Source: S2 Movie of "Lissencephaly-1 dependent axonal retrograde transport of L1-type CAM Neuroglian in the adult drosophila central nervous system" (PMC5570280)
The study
The authors use the Giant Fiber neurons of adult Drosophila, a pair of large neurons with cell bodies in the brain and axons running to the ventral nerve cord, to film axonal trafficking of Neuroglian (Nrg), the fly's only L1-type cell adhesion molecule.

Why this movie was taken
It is part of the basic description of tagged Nrg in otherwise wild-type flies; a companion movie shows an mCherry-tagged version. The fly is UAS-Nrg-eGFP;R68A06, so Nrg with eGFP at its C-terminus is made in the Giant Fibers but not in their synaptic partners. The greyscale signal is Nrg-eGFP, which is also strong at the axonal plasma membrane. One axon was imaged by confocal microscopy in the cervical connective of a dissected nervous system. A small region was photobleached for 25 s beforehand to make vesicles easier to see; it is the dark middle stretch, with unbleached axon on both sides. The soma is to the left, so leftward is retrograde and rightward anterograde. Single panel, 4 frames per second, first minute after bleaching. Scale bar 1 µm.

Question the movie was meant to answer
Do Nrg-eGFP vesicles move in the adult axon, and if so in which directions, how fast and how steadily?

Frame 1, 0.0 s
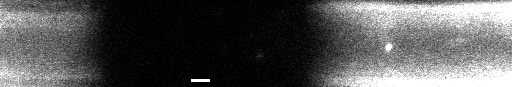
The Giant Fiber is a large-calibre axon that carries the fly's escape command from brain to ventral nerve cord, and it must keep its membrane stocked with Neuroglian far from the soma. Nrg, a transmembrane adhesion protein, is made in the cell body and travels in membrane carriers. From other work, axonal microtubules point plus-end outward, so kinesins would drive carriers toward the terminals, while dynein would return endocytosed or surplus protein toward the soma. The C-terminal eGFP sits on the cytoplasmic side and reports both surface Nrg and vesicle cargo, but cannot by itself tell new from recycled protein.

At this moment most visible Nrg is resident in the plasma membrane, seen as bright margins along the unbleached axon. The haze between them is probably out-of-focus membrane plus unresolved carriers. The roughly 11 µm bleached stretch has lost its fluorescence, not necessarily its Nrg, so bright carriers entering it must come from either side. One compact, intense punctum, probably a cargo-rich vesicle or endosome, lies in the axon interior about 4 µm distal to the bleached zone. A much fainter spot inside the zone could be a partly bleached carrier or a recent entrant. One frame cannot show whether either is moving, or which way.

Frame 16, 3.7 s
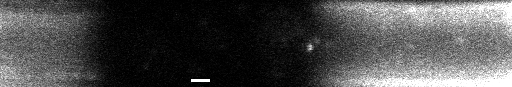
The axon is hauling Nrg carriers in both directions, and the intense one is retrograde cargo. It moves about 4 µm toward the soma in 3.7 s, reaching the distal edge of the bleached stretch at roughly 1.1 µm/s. It never visibly reverses, but its pace varies: near 1.4 µm/s between 0.5 and 2 s, about half that until 3 s, then faster again. Such directed travel rules out simple diffusion and fits dynein-driven transport, with slowing perhaps from obstacles or changing motor engagement.

A fainter punctum farther distally also heads somaward, as does the dim spot first seen inside the bleached zone. Near one margin, another faint carrier enters from the soma side at about 0.5 s and runs anterograde at roughly 2 µm/s, probably on kinesin; its dimness makes this track less certain. The bleached membrane has not visibly recovered, so resident surface Nrg exchanges far more slowly than vesicles travel.

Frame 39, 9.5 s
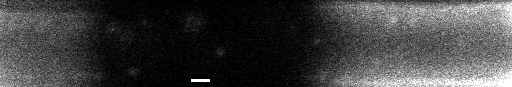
Retrograde Nrg traffic dominates this stretch, and its carriers travel in runs separated by pauses. The intense carrier goes 4.7 µm farther toward the soma, averaging 0.8 µm/s. It nearly halts between 4.8 and 6.2 s, then recovers to about 1 µm/s or more without visibly reversing. Dynein probably loses full engagement or meets an obstacle, then resumes. The carrier's dimming could be bleaching or drift out of focus, so it does not show cargo release.

A second carrier, already closer to the soma when it comes into view near one margin, pulls farther ahead at about 1.6 to 1.7 µm/s with a brief check at 5.5 s, then slows to about 0.5 µm/s from 8.5 s. Because the two are slow at different times, stalling looks local to each carrier. Blurred carriers, probably out of focus, also shift somaward, while a faint spot at the distal bleach edge stays put, perhaps docked. Another bright carrier appears distally at about 6.3 s and runs retrograde at nearly 2 µm/s with no obvious pause, so retrograde cargo includes fast, steady movers as well as halting ones. No clear anterograde run appears, and surface Nrg still has not recovered.

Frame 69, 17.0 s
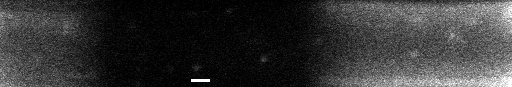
The axon still carries more Nrg toward the soma than away from it, but anterograde carriers now run through the same stretch and one carrier changes direction. A faint anterograde carrier emerges from the soma side and runs over 8 µm through the axon interior from 11.5 to 16.2 s, at a fairly even 1.75 µm/s, probably on kinesin.

The retrograde carrier that slowed near one margin sits still from about 10.8 s. At 15.2 s it sets off anterograde at about 2.5 µm/s, covering 3 µm by 16.5 s in small, continuous steps, and a fainter carrier follows it in the same lane. So a halted retrograde carrier can restart outward, probably because it holds both motor types or is handed from dynein to kinesin.

Retrograde movement remains stop-and-go. A large blurred carrier, its size exaggerated by defocus, barely moves until 10.8 s, then runs about 6 µm in 4 s and almost stops beyond the proximal bleach edge. Another leaves that edge at about 2 µm/s and halts by 13 s. The original intense carrier keeps to about 0.9 µm/s until it becomes too faint after 12 s. Fresh distal arrivals continue: one covers about 4 µm from 13.2 s, slowing at the end. Surface Nrg shows no clear recovery.

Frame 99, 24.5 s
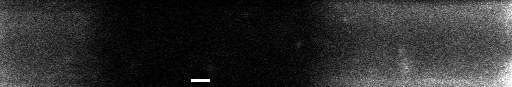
Nrg traffic runs clearly in both directions, though retrograde carriers still outnumber anterograde ones. A faint carrier crosses the proximal unbleached axon, enters the bleached stretch at about 18 s and runs roughly 7 µm near one margin at about 2 µm/s, then sits almost still from 22 s. Kinesin probably powers this run, and its pause shows that stalling is not special to retrograde cargo. In the same lane farther distally, another carrier runs anterograde at about 1.7 µm/s, halts from 18.7 to 20.3 s, then backs about 0.7 µm toward the soma, apparently a second change of direction. The carrier that restarted outward near the opposite margin has stopped again by 18 s and only jitters.

Meanwhile a retrograde carrier covers nearly 9 µm in 6.5 s, averaging 1.4 µm/s with a short check near 20.5 to 21 s, and passes that halted carrier at well under 1 µm to its side. Failure of energy supply or of all tracks across the axon is therefore unlikely; local tethering or poor motor engagement fits better. A second retrograde carrier holds near 0.8 µm/s for over 5 µm. A bright distal arrival runs somaward at 1.3 µm/s, then slows to about 0.5 µm/s; its final blurred, elongated signal could be two carriers. Surface Nrg still shows no clear recovery.

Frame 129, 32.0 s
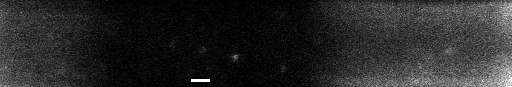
The axon sends a burst of Nrg carriers toward the soma, with several converging on the bleached stretch, while one paused outbound carrier starts again. The anterograde carrier that stopped at about 22 s stays nearly still until 26.5 s, then runs about 3 µm farther from the soma by 27.8 s at roughly 2.3 µm/s, and is lost near the distal bleach edge. Its long stop was therefore a pause, not delivery. A second, fainter outbound carrier may precede it.

The bright distal arrival, blurred at 24.5 s, becomes a compact punctum by 27 s, so its large size was mostly defocus; a fainter spot just ahead of it keeps a two-carrier reading possible. It covers about 9 µm, peaking near 1.9 µm/s at 26 to 27 s, then continues at roughly 0.8 to 1.4 µm/s. A carrier ahead of it averages 0.9 µm/s over nearly 7 µm. Two more bright carriers arrive distally: one barely moves at 26 to 27 s, then runs at 0.5 to 1 µm/s; the other slows from 1.3 to 0.6 µm/s.

Meanwhile the faint carrier near the opposite margin stays put while others pass, which again favours tethering or disengaged motors over a general failure. The clustered arrivals probably reflect chance or uneven distal supply. Surface Nrg still shows no clear recovery.

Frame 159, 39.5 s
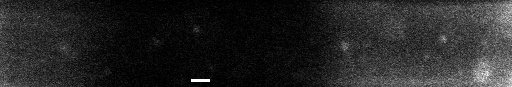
The axon now carries its clearest two-way Nrg traffic so far. At least four faint carriers enter from the soma side and run anterograde in different lanes across the axon's width. One covers more than 9 µm between 34 and 39.5 s, holding still from 35.7 to 36.3 s and otherwise running at 1.7 to 2.6 µm/s. Another crosses 7.5 µm in 3.8 s and a third, near one margin, over 5 µm in 3 s, both at about 1.9 µm/s. The others run nearer 1.5 µm/s. All are dim, so exact counts are less certain, but the speeds cluster near 2 µm/s, like the earlier, probably kinesin-driven runs. Some of this gain may be visibility, because the resident membrane signal dims with imaging while fresh carriers arrive unbleached.

The bright retrograde carrier goes on toward the soma in bursts: about 1.8 µm/s, a crawl from 33.3 to 35.3 s, then roughly 1.3 to 1.7 µm/s out of the bleached stretch. A distal one averages 0.7 µm/s, sharpening as it comes into focus.

By 37 s a very large, intense carrier enters distally and moves somaward at about 0.7 µm/s. It may be a late endosome or a cluster, though its later spread and dimming are probably defocus. A compact neighbour accelerates from 0.7 to nearly 1.9 µm/s. Surface Nrg shows no clear recovery.

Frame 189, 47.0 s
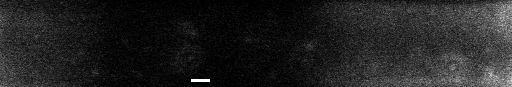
The axon keeps moving Nrg mainly toward the soma, but its largest carrier stalls and then briefly reverses. That carrier hardly progresses until about 41 s, slides about 1 µm distally by 43 s at roughly 0.5 µm/s, then turns somaward at about 0.8 µm/s. Its signal shifts in small steps in both directions without a break, so one carrier changing direction is more likely than a second replacing it. Kinesin and dynein opposing each other on one cargo would explain this. By 46 s another large one follows in the same lane.

The compact carrier at the distal bleach edge sits nearly still from 40 to 43.3 s and then creeps, while a faint one passes it at up to 2 µm/s. This again points to carrier-specific stalling. Farther in, one carrier comes into focus and moves somaward at 1.1 to 1.8 µm/s; another follows a margin at about 1.3 µm/s.

Anterograde traffic also continues. One carrier from the previous burst goes another 2.5 µm by 41 s at about 2 µm/s. The clearest run starts near the soma side at 42.8 s and covers about 9 µm by 47 s, averaging 2.1 µm/s with only a brief check at 43.6 s, probably on kinesin. Surface Nrg shows no clear recovery.

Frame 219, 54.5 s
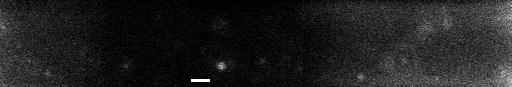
The axon now sends its brightest anterograde Nrg traffic yet: two carriers leave the soma side and cross the proximal half of the bleached stretch side by side, near opposite margins. Each covers about 7 µm from 50.8 to 54.5 s at 1.6 to 2.3 µm/s without a visible pause, probably on kinesin. A third, fainter one follows from about 52.5 s and covers nearly 5 µm at about 2.4 µm/s. One of the leading pair becomes as intense as the retrograde cargo once in focus, so the dimness of earlier anterograde carriers was not a fixed property of outbound Nrg.

On one side of the axon, a fainter somaward carrier at 1.3 to 1.9 µm/s appears to meet the outbound one at about 50.8 s, and both seem to continue, which suggests separate microtubules or lanes.

Distally, retrograde cargo lags: a new bright arrival creeps at 0.4 to 0.6 µm/s, and the large carrier averages 0.5 µm/s to 52 s. Its ringed outline with a central spot suggests a defocused small vesicle, weakening the late-endosome reading. Surface Nrg shows no clear recovery.

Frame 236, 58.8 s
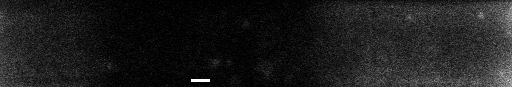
The axon ends its first minute with traffic in both directions but with many carriers stalled. The brightest outbound Nrg carrier runs about 2.7 µm farther by 56 s, at roughly 1.8 µm/s, but it blurs and its identity is then lost. Its partner near the opposite margin also spreads into haze, so neither is shown delivering its cargo. The fainter carrier behind them runs another 3.5 µm outward at 2 µm/s and then halts at about 56.2 s.

In the bleached stretch, one carrier stays nearly still from 55.5 s onward. Another runs somaward about 3.7 µm from 56.5 s at 1.3 to 2 µm/s. A third closes on the halted carrier from the distal side, slowing from about 0.9 to 0.5 µm/s, perhaps at a shared obstacle. Distally, one carrier sharpens as it creeps somaward at about 0.5 µm/s, while a neighbour holds position from 56 s.

Motors probably engage and disengage cargo by cargo. A minute of vesicle passage has not visibly restocked the surface membrane here: the signal between carriers is no higher than at 10 s. The flanks have lost about 70% of their brightness to imaging, however, so a slow partial exchange is not excluded.

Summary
The Giant Fiber supplies its long axon with Neuroglian made in the soma and carries Nrg back in membrane carriers. Known polarity in fly axons suggests kinesin drives outward and dynein somaward runs; neither motor is labelled here. At 0 s most visible Nrg is at the axon surface. Until about 10 s traffic is mainly somaward, with one early outbound run. From 10 to 22 s several anterograde runs appear and a halted retrograde carrier restarts outward. A somaward burst follows by 32 s, while a paused outbound carrier resumes. At 32–41 s at least four outbound carriers run in different lanes, another crosses at 43–47 s, and the brightest pair leaves at 50.8–54.5 s with a third behind. A large distal carrier stalls and briefly reverses at 41–43 s, and several are halted at the end. Carriers pass stalled ones, so stopping is probably local. Surface Nrg never visibly refills the bleached stretch, although the flanks lose about 70% of their brightness during imaging, which could hide slow exchange.

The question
Yes: Nrg carriers move in both directions, and the movie answers this clearly. Retrograde carriers dominate and vary widely, from about 0.5 to 1.4 µm/s for most and up to about 2 µm/s for some that run steadily. Anterograde runs cluster near 2 µm/s (about 1.5–2.5) and are more even, but they also pause. Pauses occur at 4.8–6.2, 33.3–35.3 and 40–43.3 s, for example, and at least two carriers reverse, at about 15 and 41–43 s. This fits a later study of the same neurons, which describes fast, continuous vesicles in both directions plus slow retrograde ones that often change speed (PMC6640005). Exact shares are only partly answered: this is one axon, and faint carriers leave focus.

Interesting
1. Retrograde carriers outnumber anterograde ones. Adult axons may recycle or clear much Nrg, or outbound carriers may be smaller and dimmer. I am fairly sure of the visible excess, unsure of its cause. In a companion movie of an axon with Lis1, a dynein regulator, knocked down, most bright carriers sit still or make only short runs, unlike its control, which supports dynein. Photoconverting Nrg in the soma or distal axon, with Rab markers, would separate new from endocytosed cargo.

2. Carriers stall while others pass, and some restart the other way. Local tethering, weak motor engagement or opposing motors on one cargo could explain this. Passing and the 15 s reversal are well supported; the large carrier's reversal is likely but it is blurred. Faster volumetric imaging with labelled microtubules, plus mild kinesin or dynein impairment, would test it.

3. Surface Nrg does not visibly recover within a minute despite vesicle passage. Ankyrin may anchor it: in larval motor neurons only about 40% of Nrg is mobile over 200 s, rising to about 80% without the Ankyrin-binding motif (PMC3627646). I am moderately sure exchange is slow here, not why. Longer recovery, corrected for imaging bleaching, could be compared with Nrg lacking Ankyrin binding.

